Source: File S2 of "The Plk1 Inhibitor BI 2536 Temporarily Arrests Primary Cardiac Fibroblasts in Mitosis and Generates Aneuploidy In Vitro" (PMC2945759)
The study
The authors isolate ventricular heart muscle cells (cardiomyocytes) from 1–3-day-old Sprague-Dawley rat pups and grow them in dishes. Preplating removes most other cells, but some dividing cells, mainly cardiac fibroblasts, can remain. The authors test what BI 2536, a drug that inhibits the mitotic kinase Plk1, does to the cardiomyocytes and to the dividing cells.

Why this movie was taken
It is the control, a cardiomyocyte culture without BI 2536, for comparison with a companion movie of a treated culture. Video imaging was used to examine contraction (beating) as a measure of cardiomyocyte function. It is a single panel of transmitted light with no fluorescent marker; overview movies were made on a Leica DMIL microscope with a camera. The dark corners lie outside the round field of view. No label identifies individual cell types. Frame interval, total duration, age of the culture and scale are not stated.

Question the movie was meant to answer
What contraction, if any, do cells in an untreated culture show, how often and where in the field, and what do the cells look like?

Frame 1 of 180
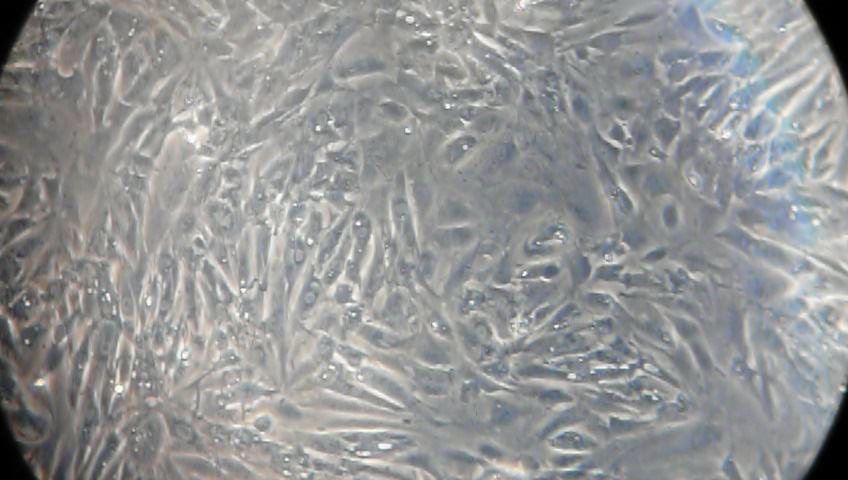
The neonatal rat ventricular cells have attached, spread and joined into a nearly confluent sheet, the arrangement in which cardiomyocytes can pull on and excite one another. In such cells generally, a spontaneous action potential admits calcium through L-type channels, the sarcoplasmic reticulum releases more, and myosin shortens the sarcomeres until calcium is pumped away. Gap junctions pass the excitation on, so a well-coupled sheet beats together while poorly coupled patches beat alone. Postnatal cardiomyocytes largely leave the cell cycle, whereas leftover fibroblasts divide and need Plk1 for mitosis. This untreated culture therefore sets the baseline beat against which BI 2536 is judged.

Tightly packed spindle-shaped cells lie in locally aligned bundles, some converging on common points as if under shared tension, and thin, broadly spread cells fill the areas between. The thicker, elongated cells with oval nuclei are probably cardiomyocytes and the flat ones may be fibroblasts, but shape alone cannot settle this without a marker. Small refractile granules, perhaps lipid droplets, vacuoles or debris, dot many cells, yet most remain spread and attached, with no widespread rounding or detachment. One still frame cannot show whether any cell is contracting; that needs repeated, reversible shortening in the frames ahead.

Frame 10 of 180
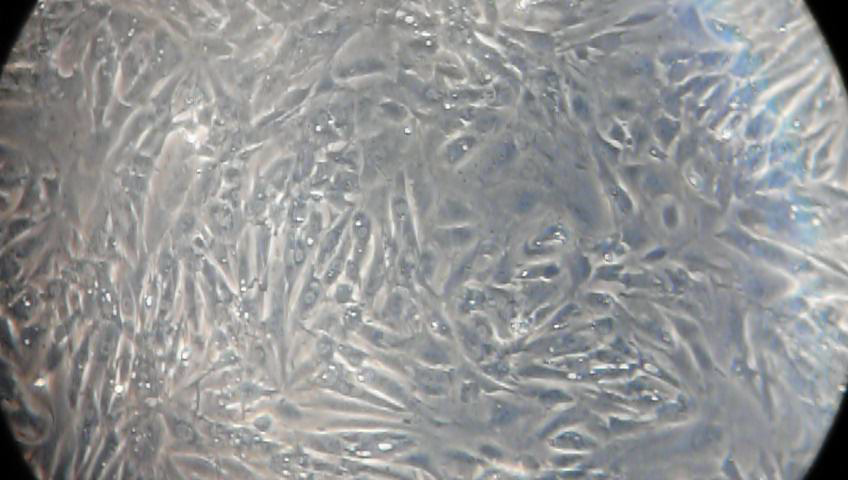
The sheet is relaxing from a contraction that was already under way when recording began. The spindle-cell clusters and bundles start drawn in and slide back outward together, losing about half of that displacement by frames 3–4 and about nine tenths by frame 10. The shifts are a small fraction of a cell's width but go in consistent directions across widely separated clusters. The broad cell with the prominent nucleus stays still, so this is local lengthening of particular cells and not movement of the dish.

A fast start that slows into a long tail is what falling cytosolic calcium should produce: in cardiomyocytes generally, SERCA and the sodium-calcium exchanger remove calcium, cross-bridges detach, and stretched neighbours and adhesions pull the cell back to length. The onset of this contraction lies before the first frame, so its full strength and duration are unknown. The moving cells are probably cardiomyocytes, since non-muscle myosin in fibroblasts would relax far more slowly if this is near video speed. The still broad cell may be a fibroblast or simply a cell out of reach of the pull.

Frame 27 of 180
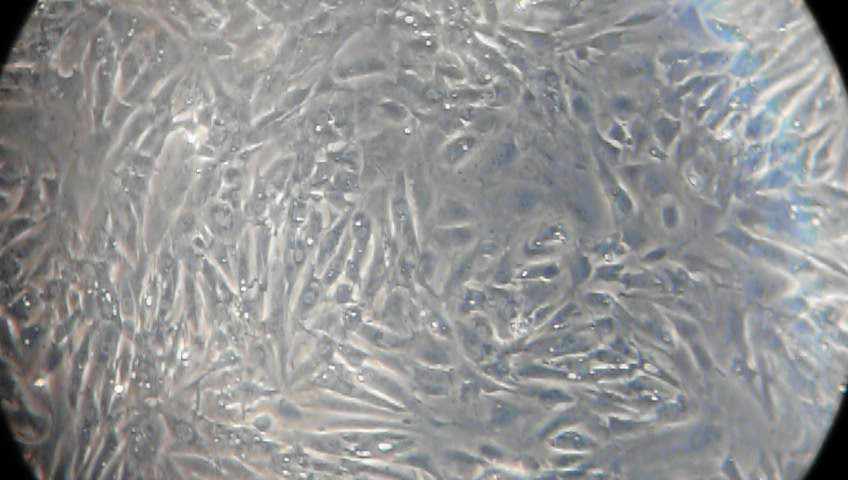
The sheet completes its relaxation and then rests. The contracting clusters creep outward by the last few per cent until about frame 18, then hold their resting lengths, while the broad cell and its oval nucleus stay as they were. No new shortening begins.

This is diastole for the cells that were just relaxing: calcium is presumably back at its low resting level, troponin–tropomyosin again blocks most of myosin's access to actin, and the sheet waits for the next spontaneous action potential. Ventricular cells generally have weak pacemaker activity, so the next beat probably depends on whichever cells or small group depolarise first, with gap junctions recruiting the rest. The long, slow tail may reflect the last calcium removal, or viscoelastic recoil of neighbours that had been pulled. Motion alone cannot separate the two. With only one relaxation seen, and no onset, there is still no beat interval to report. All cells remain spread and attached.

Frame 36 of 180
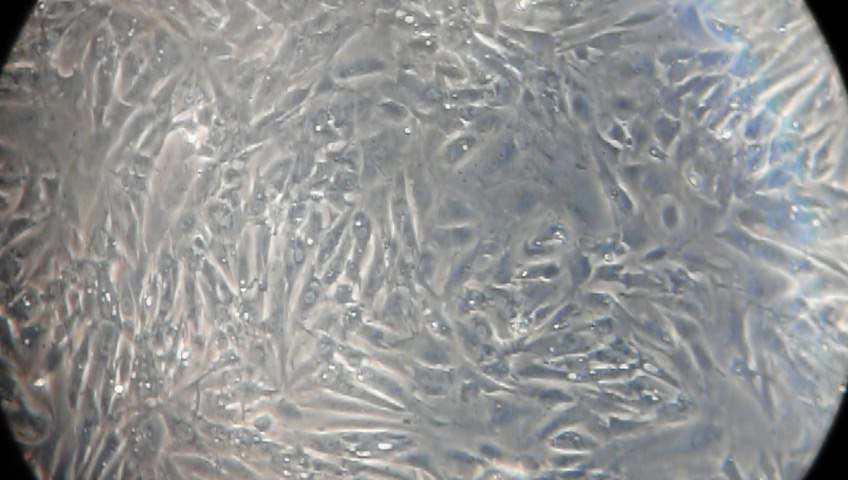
The sheet begins a beat. The clusters hold their resting lengths through frame 34; then, in the last two frame steps, spindle cells in many parts of the field shorten abruptly and draw neighbours and attached granules inward toward the middle of each cluster. The slender cell beside the broad cell is tugged along its length, and the elongated cells at the field's edge are pulled in, yet the broad cell's oval nucleus does not move.

The abrupt, nearly simultaneous start means that the separate clusters share one trigger. An action potential passing through gap junctions is the probable link, because a mechanical pull would fade with distance and would not start distant clusters together. The calcium influx and release that follow would engage myosin in each excited cell. The thin, broad cells between clusters stay almost still, so they either lack sarcomeres, as fibroblasts do, or are too well spread and anchored to shorten visibly. No cell rounds up for mitosis, but that process is generally much slower than a beat, so its absence here says little about proliferation.

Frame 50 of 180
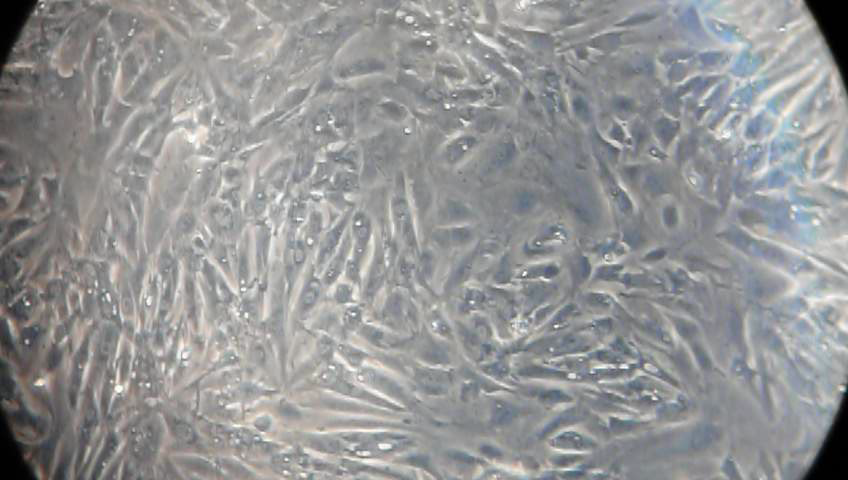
The sheet completes its first full beat in view. The clusters reach their shortest length at about frame 40, hold it for only a few frames, then lengthen again; displacement is halved by frame 47 and down to about a fifth by frame 50. Roughly two-fifths of the field moves, including the spindle-cell bundles opposite the broad cell, a cluster of granule-rich cells below it and the fan at the field's edge. Broad, thin areas, and the broad cell's nucleus, hardly move.

The stroke is lopsided: most of the shortening takes about three frames, whereas the matching stretch of relaxation takes about nine. That fits the physiology, since channel opening and sarcoplasmic reticulum release raise calcium quickly, while pumping it away and letting cross-bridges detach takes longer. Cells within a cluster move toward a shared centre, so they pull against one another as well as against the dish, which probably explains the small excursion. Adhesion to the substrate is known to hold shortening of cultured neonatal myocytes below 10% [PMC5017731]. This reversible stroke shows working contraction in the untreated culture.

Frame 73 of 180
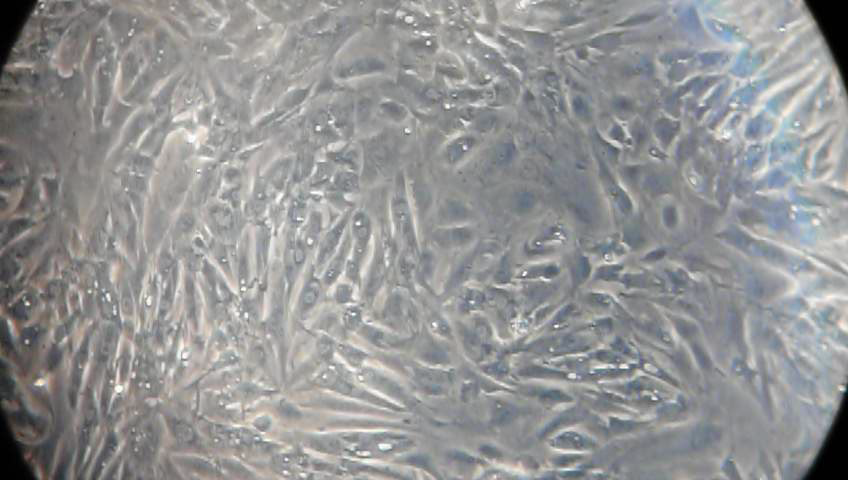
The sheet finishes relaxing and returns to rest. The last tenth or so of the shortening fades by about frame 60, after which the spindle clusters, the granule-rich bundle and the fan at the field's edge stay at their resting lengths. They come back to the positions they held before the beat, so the stroke was elastic and reversible and was not a lasting retraction.

The rest is a real diastolic pause, because the same cells moved clearly a short time earlier. Above half its height, the beat just completed lasted about eleven frames. If the movie runs at 25–30 frames per second, which is a guess, that is about 0.4 s, a plausible twitch for neonatal ventricular cells. In that case each pause would last a second or more, during which sodium-calcium exchange, background currents or spontaneous calcium release in the leading cells would slowly bring them to threshold. With only one onset seen so far, the frames do not yet give an interval.

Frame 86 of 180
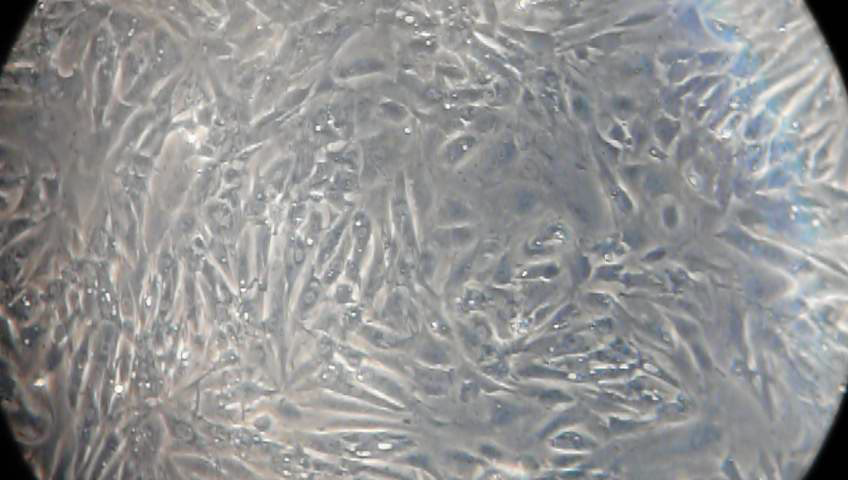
The sheet rests until frame 84 and then starts its second full beat. Within the last two frame steps the spindle clusters shorten abruptly again, and the slender cell near the broad cell and the fan at the field's edge are pulled the same way as before. This onset comes 50 frames after the previous one, the first beat interval the movie gives.

Clusters on opposite sides of the field start within about two frames of each other, so one excitation probably reaches all of them through gap junctions. The frames are too coarse to tell where it begins or which way it travels. The broad cell's oval nucleus is a useful passive strain marker: it neither shifts nor deforms while cells close by contract. That cell is therefore probably not contracting strongly itself, and its attachments must carry little of its neighbours' pull. It may be a fibroblast, or a flat myocyte held firmly by the dish. At 25–30 frames per second, a guess, the interval would be about 1.7–2 s.

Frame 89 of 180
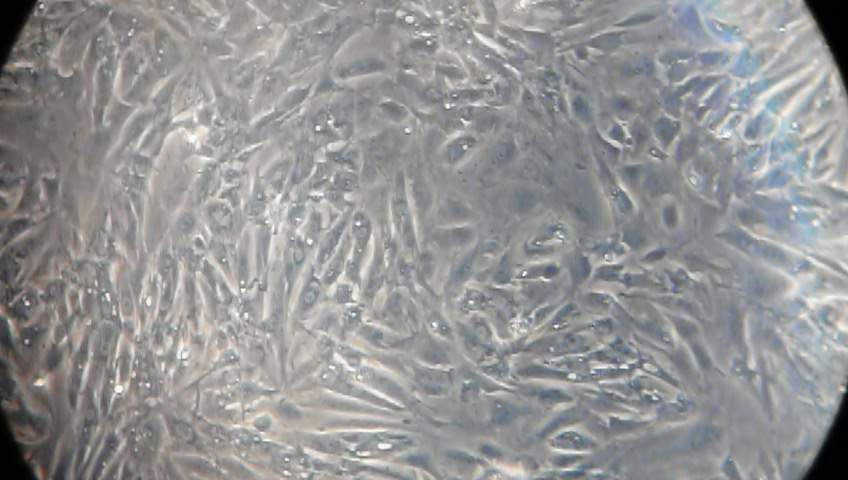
The sheet completes the shortening phase of its second beat. The clusters gain only the last quarter of their displacement over these three frame steps and slow as they approach their shortest length. The broad cell's nucleus and the angular cells above it remain still, while the cells just below the small dark cell are drawn in.

The slowing suggests that myosin's pull is coming into balance with the load: stretched neighbours, adhesions to the dish and the cell's own elastic elements resist more as shortening proceeds. In cardiomyocytes generally, calcium is near or just past its peak by this point, since force lags behind the calcium transient. The pattern of which cells move, and in which direction, repeats the first beat closely. That argues for the same contracting cells attached at the same places, and against random jitter. Because active clusters lie beside still ones, the field is a mosaic of contracting cells and cells that at most are dragged.

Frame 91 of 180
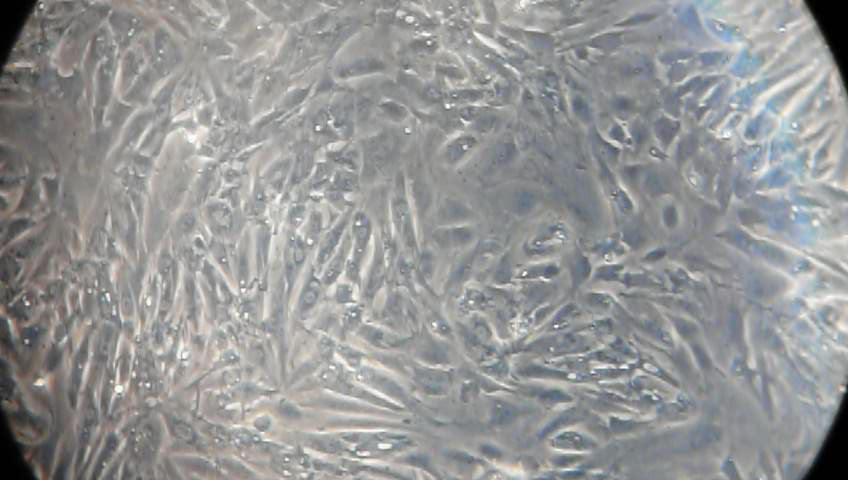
The sheet stays at the peak of its second contraction. The clusters are at their shortest and scarcely move over these two frame steps, so stillness here means held tension and not rest: the same cells sit measurably inward of where they lay before the beat. In the densest cluster opposite the broad cell, the contracted cells also look brighter.

The brightening could come from thickening, since a shortening myocyte keeps nearly constant volume and must bulge, but bright edges carried inward would look similar. At this turning point, cross-bridges cycling against the load balance the elastic pull of neighbours and adhesions. As calcium falls, fewer new cross-bridges should form and the balance should tip toward lengthening. The broad cell's nucleus remains in its resting position, so the held tension is confined to the contracting clusters and what they grip. Frames taken only at this moment would look motionless, which shows why a contraction must be judged against the resting position.

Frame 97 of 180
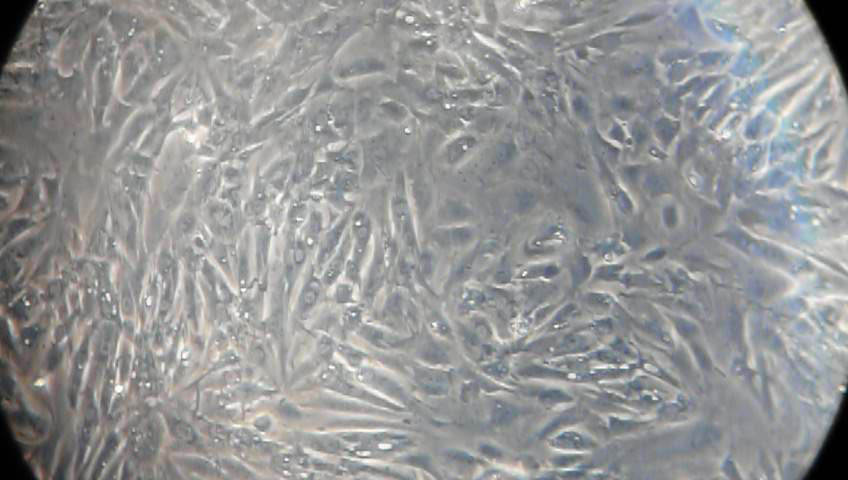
The sheet relaxes from its second beat. The spindle-cell clusters begin to lengthen after frame 92, and by frame 97 they have given back half of their displacement. Tapered tips and attached granules in the bundles opposite the broad cell move back the way they came, without sliding past their starting lines.

Relaxation probably begins as SERCA refills the sarcoplasmic reticulum and the sodium-calcium exchanger extrudes the calcium that entered, so that troponin–tropomyosin again covers the binding sites on actin. Some of the return is passive, because neighbours stretched during the stroke recoil. Clusters do not all release equally fast, and the order in which they release is similar to that in the first beat. That repeatability suggests fixed local differences, such as in calcium handling, action potential duration or the stiffness of what each cell pulls against. The still, broad cells between clusters neither lead nor follow this lengthening.

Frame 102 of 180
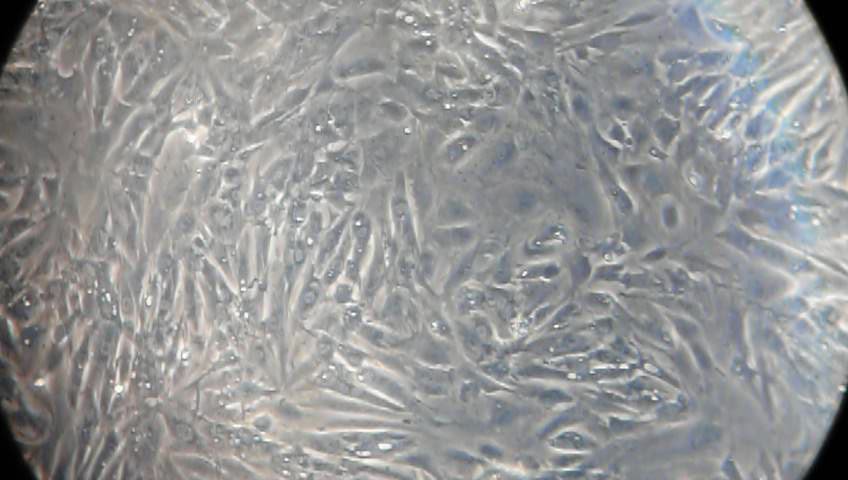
The sheet nears the end of relaxation. The clusters give back most of what remains of their shortening, from about half to a tenth of the peak, fastest at first and then with a slowing tail. The bundles opposite the broad cell, the granule-rich cells and the fan at the field's edge all move outward together.

This second beat has the same shape as the first: a quick shortening, a short peak and a slower, decelerating return, with about the same width and displacement. Two matching strokes from the same cells suggest that each excitation releases a similar amount of calcium and that the sarcoplasmic reticulum refilled adequately in the interval between them. There is no sign of alternating strong and weak beats, though two beats are too few to exclude that. The cells remain attached throughout, so the adhesions withstand the repeated pull. Fibroblast-rich patches may lie between the clusters, but the moving bundles themselves are best explained as cardiomyocytes.

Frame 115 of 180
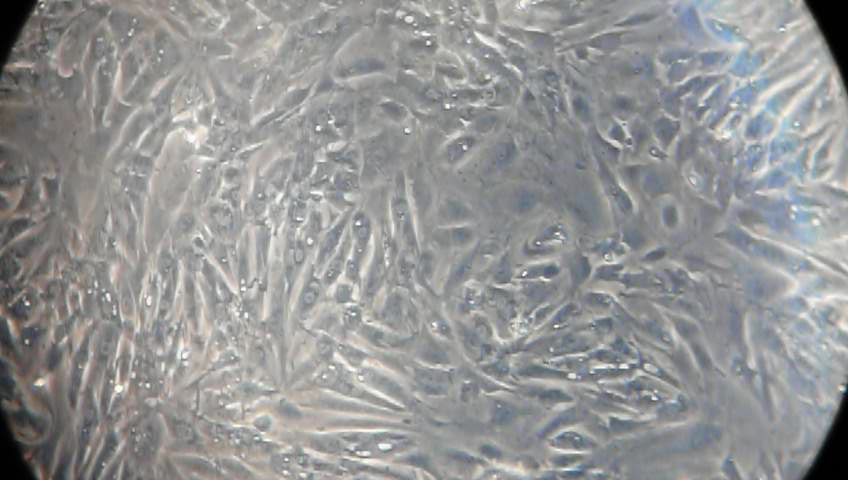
The sheet settles into its second full diastolic pause in view. The last tenth of the shortening fades over the first few frames, and by about frame 110 the spindle clusters, tapered tips and branching processes lie at their resting positions again. The broad cell's nucleus is unchanged.

The cells that just contracted are now probably repolarised and refilling their calcium stores, while any leading pacemaker cells drift back toward threshold. In murine ventricular cultures generally, spontaneous excitations spread rapidly across the whole preparation and are separated by longer silent intervals [PMC9541716], the same pattern of brief shared strokes and long pauses seen here. The bundles hold their alignment between beats, so a steady tension, probably from non-muscle myosin and passive elasticity, keeps them taut without calcium-triggered contraction. This matters for the control: the untreated culture does beat, so beating in BI 2536-treated cells can be compared with a working baseline.

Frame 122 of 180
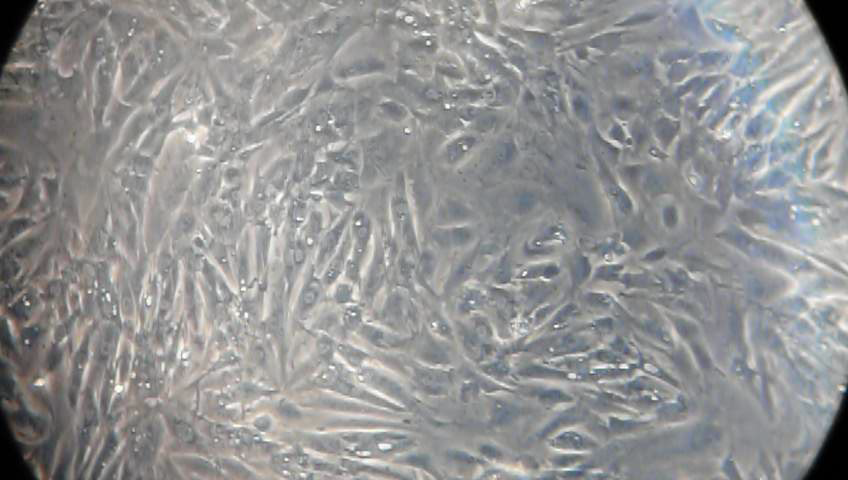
The sheet rests. The spindle clusters, the slender cell beside the broad cell, the small dark cell and the fan at the field's edge keep their resting lengths over these seven frame steps, and nothing shortens.

This is diastole between beats, about 30–37 frames after the last onset and still within the 50-frame interval seen before, so a pause is expected. Excitable cells here have presumably recovered from the last action potential and wait for a pacemaker cell to reach threshold. The broad, thin cells behave the same at rest as during the beats, so they can be recognised as non-contracting only by comparison with contraction. They may load their neighbours electrically, since cardiac myofibroblasts slow conduction in neonatal rat co-cultures [PMC7904933], but the shared timing of the clusters shows no block here.

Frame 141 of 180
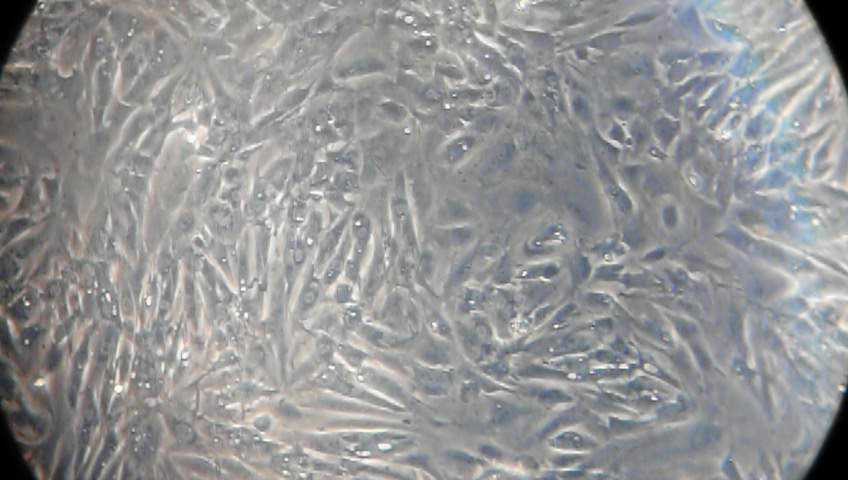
The sheet stays at rest through these nineteen frame steps, and the pause grows longer than the previous one. By frame 141, about 57 frames have passed since the last beat began, more than the 50 frames that separated the first two onsets, yet no cluster shortens. The rhythm is therefore not strictly regular.

Uneven intervals are normal for such cultures: monolayers of neonatal rat ventricular myocytes show beat-rate variability with features like those of heart-rate variability [PMC9541716]. Here a leading cell may be drifting more slowly toward threshold, or an excitation may have failed to spread. Motion cannot tell these apart. A weakening of contraction seems less likely, because no small or partial stroke appears. The clusters hold their resting positions without sagging outward, so steady passive and non-muscle tension still sets their shape. Voltage or calcium imaging would show whether subthreshold or local activity fills the silence.

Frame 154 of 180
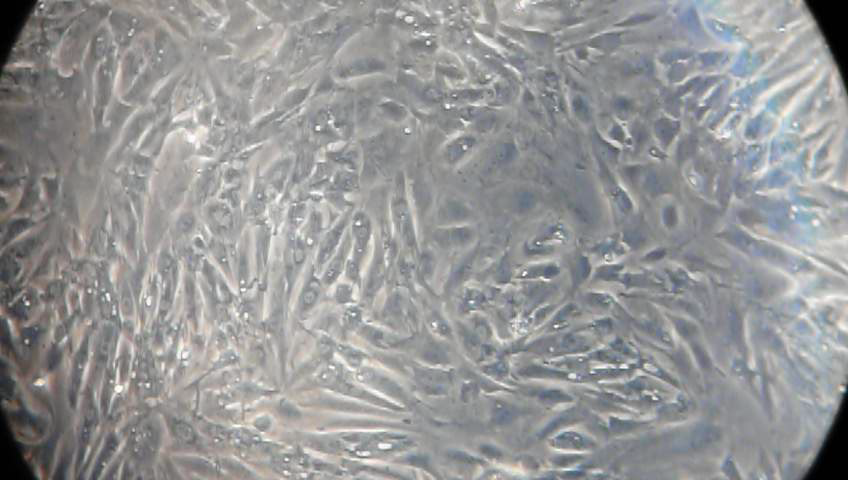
The sheet rests until frame 152 and then begins its third full beat. By frame 154, clusters across the field have already made more than half of a stroke of the earlier size. The spindle bundles, the slender cell beside the broad cell and the fan at the field's edge are again drawn inward together, and the broad cell's nucleus stays in place. This onset comes about 69 frames after the second, compared with 50 frames between the first and second.

The longer pause, followed by an abrupt beat, shows that the sheet remained excitable and was waiting for a trigger. Distant clusters again start within about two frames of each other, so the delay was shared by all of them. It probably arose in the pacemaking cells that lead the sheet, because independent clusters would have drifted apart in timing. At 25–30 frames per second, a guess, this interval would be about 2.3–2.7 s. The processes leading to the field's edge carry the pull of contracting cells there but do not visibly move the broad cell.

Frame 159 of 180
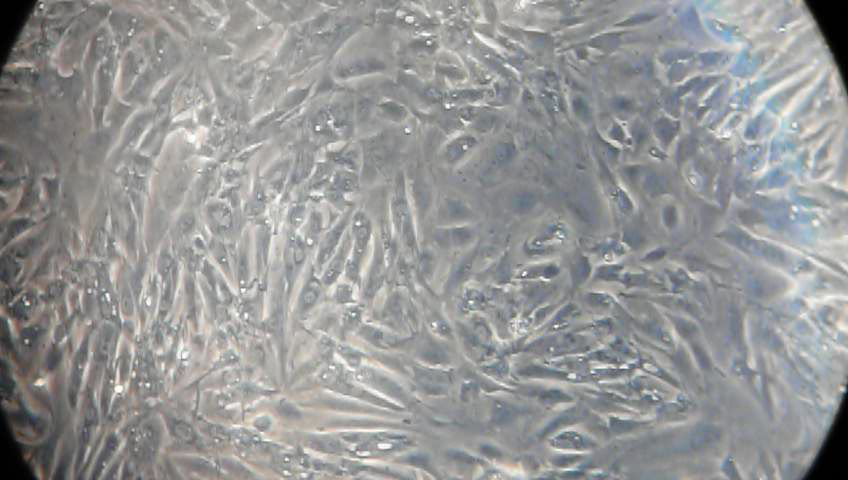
The sheet completes the shortening phase of its third beat. The clusters draw further inward until about frame 157 and then hold near their shortest length. The fan of elongated cells at the field's edge, the slender cell near the broad cell and the bundles opposite it all reach their peak together, while the broad cell's nucleus and the angular cells above it stay still.

The peak displacement matches the earlier beats despite the longer pause before it. In heart muscle, a longer interval can allow more calcium release and a stronger beat. Nothing of that kind is evident here, perhaps because the stores were already full, or because adhesion to the dish limits shortening and hides a rise in force. Almost the same cells move in the same directions each time, so the contracting network has been stable across the movie. That makes it likely that the moving clusters are cardiomyocytes, with non-contracting or tightly anchored cells lying between them.

